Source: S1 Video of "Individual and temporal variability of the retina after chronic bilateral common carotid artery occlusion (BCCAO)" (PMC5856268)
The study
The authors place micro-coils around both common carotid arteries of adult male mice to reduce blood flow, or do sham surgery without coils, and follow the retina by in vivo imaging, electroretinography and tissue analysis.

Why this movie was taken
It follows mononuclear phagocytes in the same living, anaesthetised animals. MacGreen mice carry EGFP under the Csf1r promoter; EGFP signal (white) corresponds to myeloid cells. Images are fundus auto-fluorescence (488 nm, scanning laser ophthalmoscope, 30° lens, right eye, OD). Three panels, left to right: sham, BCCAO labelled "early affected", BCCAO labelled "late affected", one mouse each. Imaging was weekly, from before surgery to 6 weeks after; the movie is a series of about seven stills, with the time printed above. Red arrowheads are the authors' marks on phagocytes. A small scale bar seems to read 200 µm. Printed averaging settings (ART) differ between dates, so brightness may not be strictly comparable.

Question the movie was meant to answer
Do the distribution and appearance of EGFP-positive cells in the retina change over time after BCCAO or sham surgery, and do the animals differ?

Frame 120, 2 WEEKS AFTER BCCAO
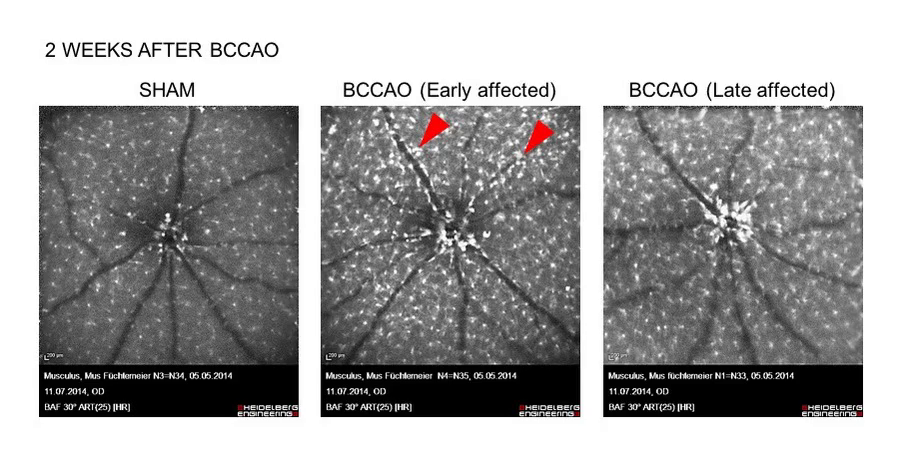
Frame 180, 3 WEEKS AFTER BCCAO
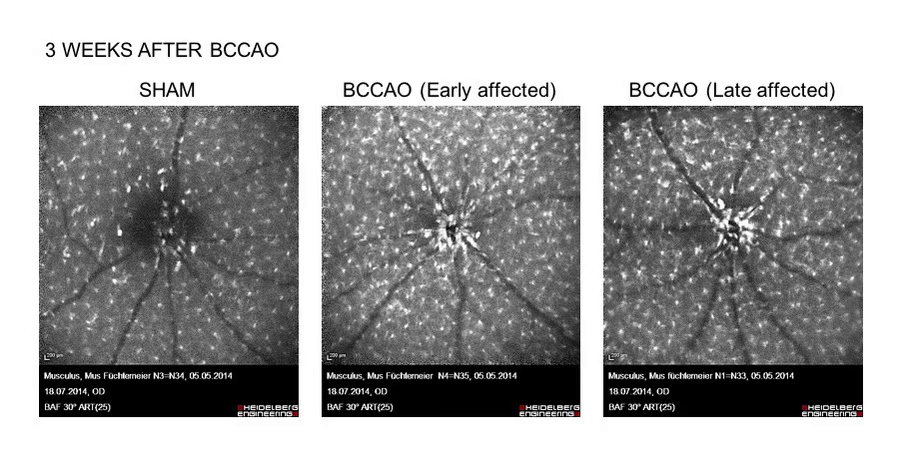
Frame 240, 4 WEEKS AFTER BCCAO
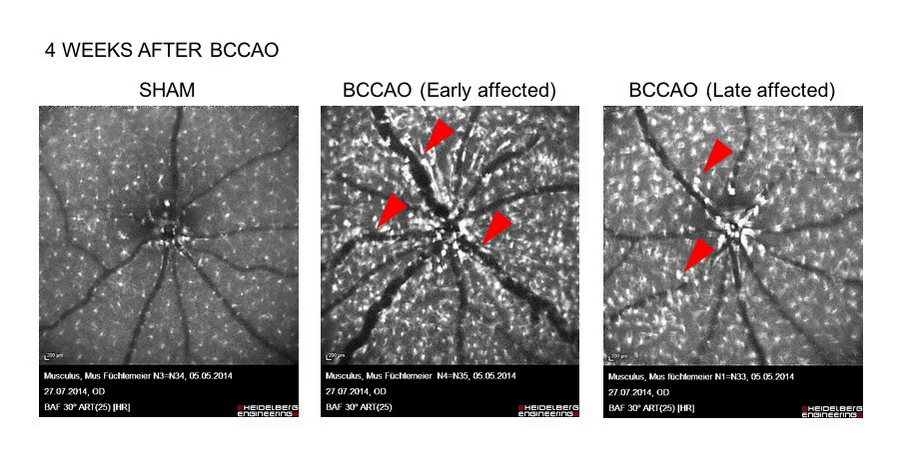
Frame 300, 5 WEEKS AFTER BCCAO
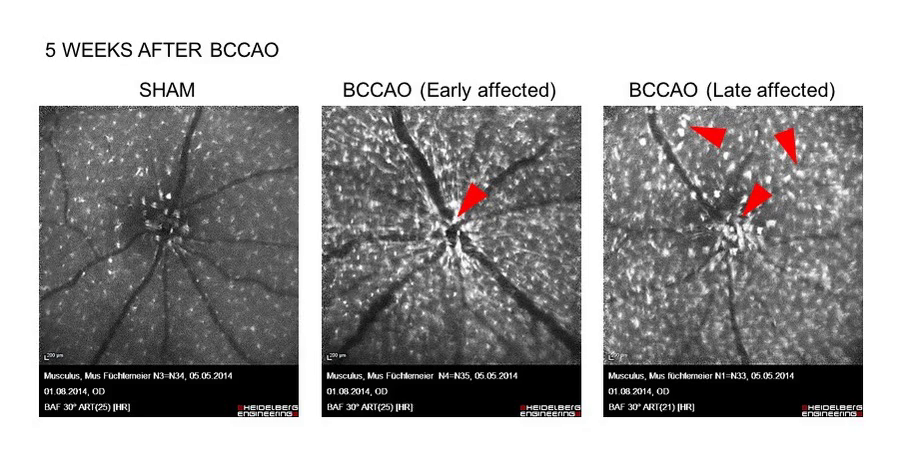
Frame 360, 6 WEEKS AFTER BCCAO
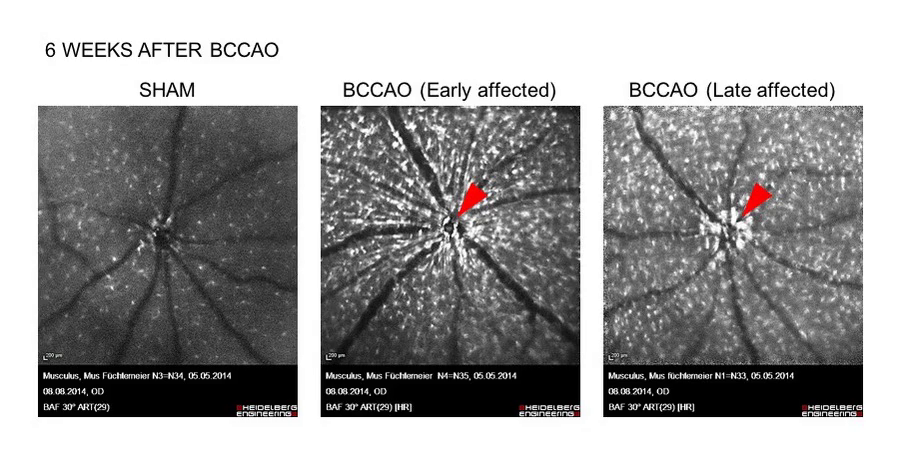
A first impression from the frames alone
Elongated phagocytes form radial rows between vessels and converge on the disc. Seen: at 4 weeks elongated EGFP-positive cells form radial rows in the upper retina. By 6 weeks rows converge on the disc from nearly every side, many in the gaps between large vessels. The alignment is strongest near the disc, and cells farther out, especially in the lower retina, look more like separate dots. Established: ganglion cell axons converge and become denser toward the disc, and rod-shaped microglia align along injured axons after optic nerve injury. Inference: myeloid cells are probably following ganglion cell axons in the nerve fibre layer, which would report inner retinal or optic nerve damage in a living animal. Radial peripapillary capillaries run in the same direction and could guide them instead. Clearance of axon debris is not shown.

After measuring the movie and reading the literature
Immune cells line up toward the optic disc
In one of two mice with reduced blood flow to the eye, at the last of six weekly follow-ups, glowing immune cells in the retina had stretched out and pointed toward the optic nerve exit; what guides them, and whether nerve fibres are damaged, was not tested.

What could not be tested comes first. No depth record, axon stain, endothelial stain or axon count exists for this eye, so what guides these cells and whether axons are damaged are untested. The source paper's ganglion-cell counts do not support damage: 90 vs 94 per mm, p=0.833, though in few animals and in sections.

What is seen is narrower than the first reader's account but real. In 1 of 2 BCCAO mice, at 1 of 7 time points, elongated EGFP-positive cells point along the disc radius. At week six this holds in every quadrant and away from detected vessels. The best convergence point lies a few pixels from the disc. With uniform smear removed, the radial coefficient is 0.42 (CI 0.30-0.54); the other 20 panels, including all 7 sham and all 7 late-affected, are at or below 0.17. Order declines outward, as described, and blob density near the disc rises.

Several measurements go the other way. Neighbour directions are not radial at week six, so rows are a by-eye impression while single-cell alignment is measured. Upper streaks are visible at week four, but comparable scores occur in that sector at week three and in sham at week six, and the effect weakens away from vessels. Panel-wide order at weeks four and five includes zero. This mouse already had weak order before surgery and at week two, and the structure tensor separates week six less sharply.

Axon bundles are my leading inference, at about even odds. Angiograms in Fig 1B look like this mouse and, by eye, lack dense parallel capillaries in several sectors filled with rows. Perivascular guidance remains a serious rival, since live imaging in glaucoma-prone mice shows radial perivascular rows. A focal shift exposing superficial cells could contribute.

The paper reports week-six accumulation around the disc but, in passages read, not alignment. Similar streaks are visible, undescribed, in Fig 2A in what looks like a second mouse. The nearest known result is rod-like microglia forming disc-to-periphery trains along axons in mouse ocular hypertension; transection gives similar cells. Searches and passages read found no such report for mouse carotid narrowing. What is left as new is one measured animal in a new setting. Flat mounts at six weeks stained for EGFP, neurofilament and endothelium would decide between axon and vessel.

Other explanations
1. Radial or perivascular guidance (about 30%). For: live cSLO in DBA/2J mice shows radial rows of bipolar perivascular cells; the paper describes accumulation around veins; week 4 order weakens away from vessels. Against: at week 6 order persists >=9 px from detected vessels and the angiogram, by eye, lacks matching capillaries in several sectors. Fine or unperfused capillaries cannot be excluded.
2. Focal-plane shift revealing already radial superficial cells (about 15% as the main cause). For: no depth record; weak radial order in this mouse before surgery and close to the disc in most panels; detected vessel area jumps at week 4. Against: weeks 4 and 5 have equally prominent vessels without the full pattern; blob density rises. Untested.
3. Smear, averaging or optics (under 5% for week 6). A uniform orientation bias is real (up to 0.42) and undermines week 4. It cannot align cells horizontally on both sides of the disc and vertically above and below it; a magnification blur should centre on the image and grow outward, while this centres near the disc and declines.
4. Cell identity: Csf1r-EGFP does not separate microglia from infiltrating monocytes. Untested; compatible with 1 or the axon reading.

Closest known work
Nearest: PMC3867486 (opened), mouse ocular hypertension: rod-like microglia in trains from the disc outward, clearest centrally, parallel to axons and unrelated to vessels. Same geometry; differs in insult, fixed tissue, axon and vessel markers.
PMC4649910 (opened): rat optic nerve transection; aligned rod microglia at 7-21 days, gone by 6-8 weeks; here order is clear only at week 6.
PMC8931466 (opened): review of rod microglia along degenerating axons.
PMC4415894 (opened): live cSLO of GFP cells in DBA/2J mice; radial rows of bipolar perivascular cells. Same imaging, but along vessels.
PMC4490716 (opened): mouse carotid coils; ramified and amoeboid Iba1 cells in sections; no radial alignment in passages read.
PMC2699342 (opened): rat carotid occlusion; optic nerve degeneration with microglial activation; no retinal alignment in passages read.
Left as new: the alignment seen in a living mouse under chronic carotid narrowing, n=1 measured.

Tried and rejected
Panel-wide radial order at weeks 4 and 5: CIs include zero. End-to-end chaining by neighbour direction: no radial signal at week 6. Uniform smear: real in many panels, fitted out, week 6 survives. Disc-centre error, threshold, vessel distance: week 6 robust. A check returned no output and was rerun as checks. Fig 1B could not be loaded for a pixel overlay, so that comparison is by eye. The high-frequency ratio as a focus measure was inconclusive.

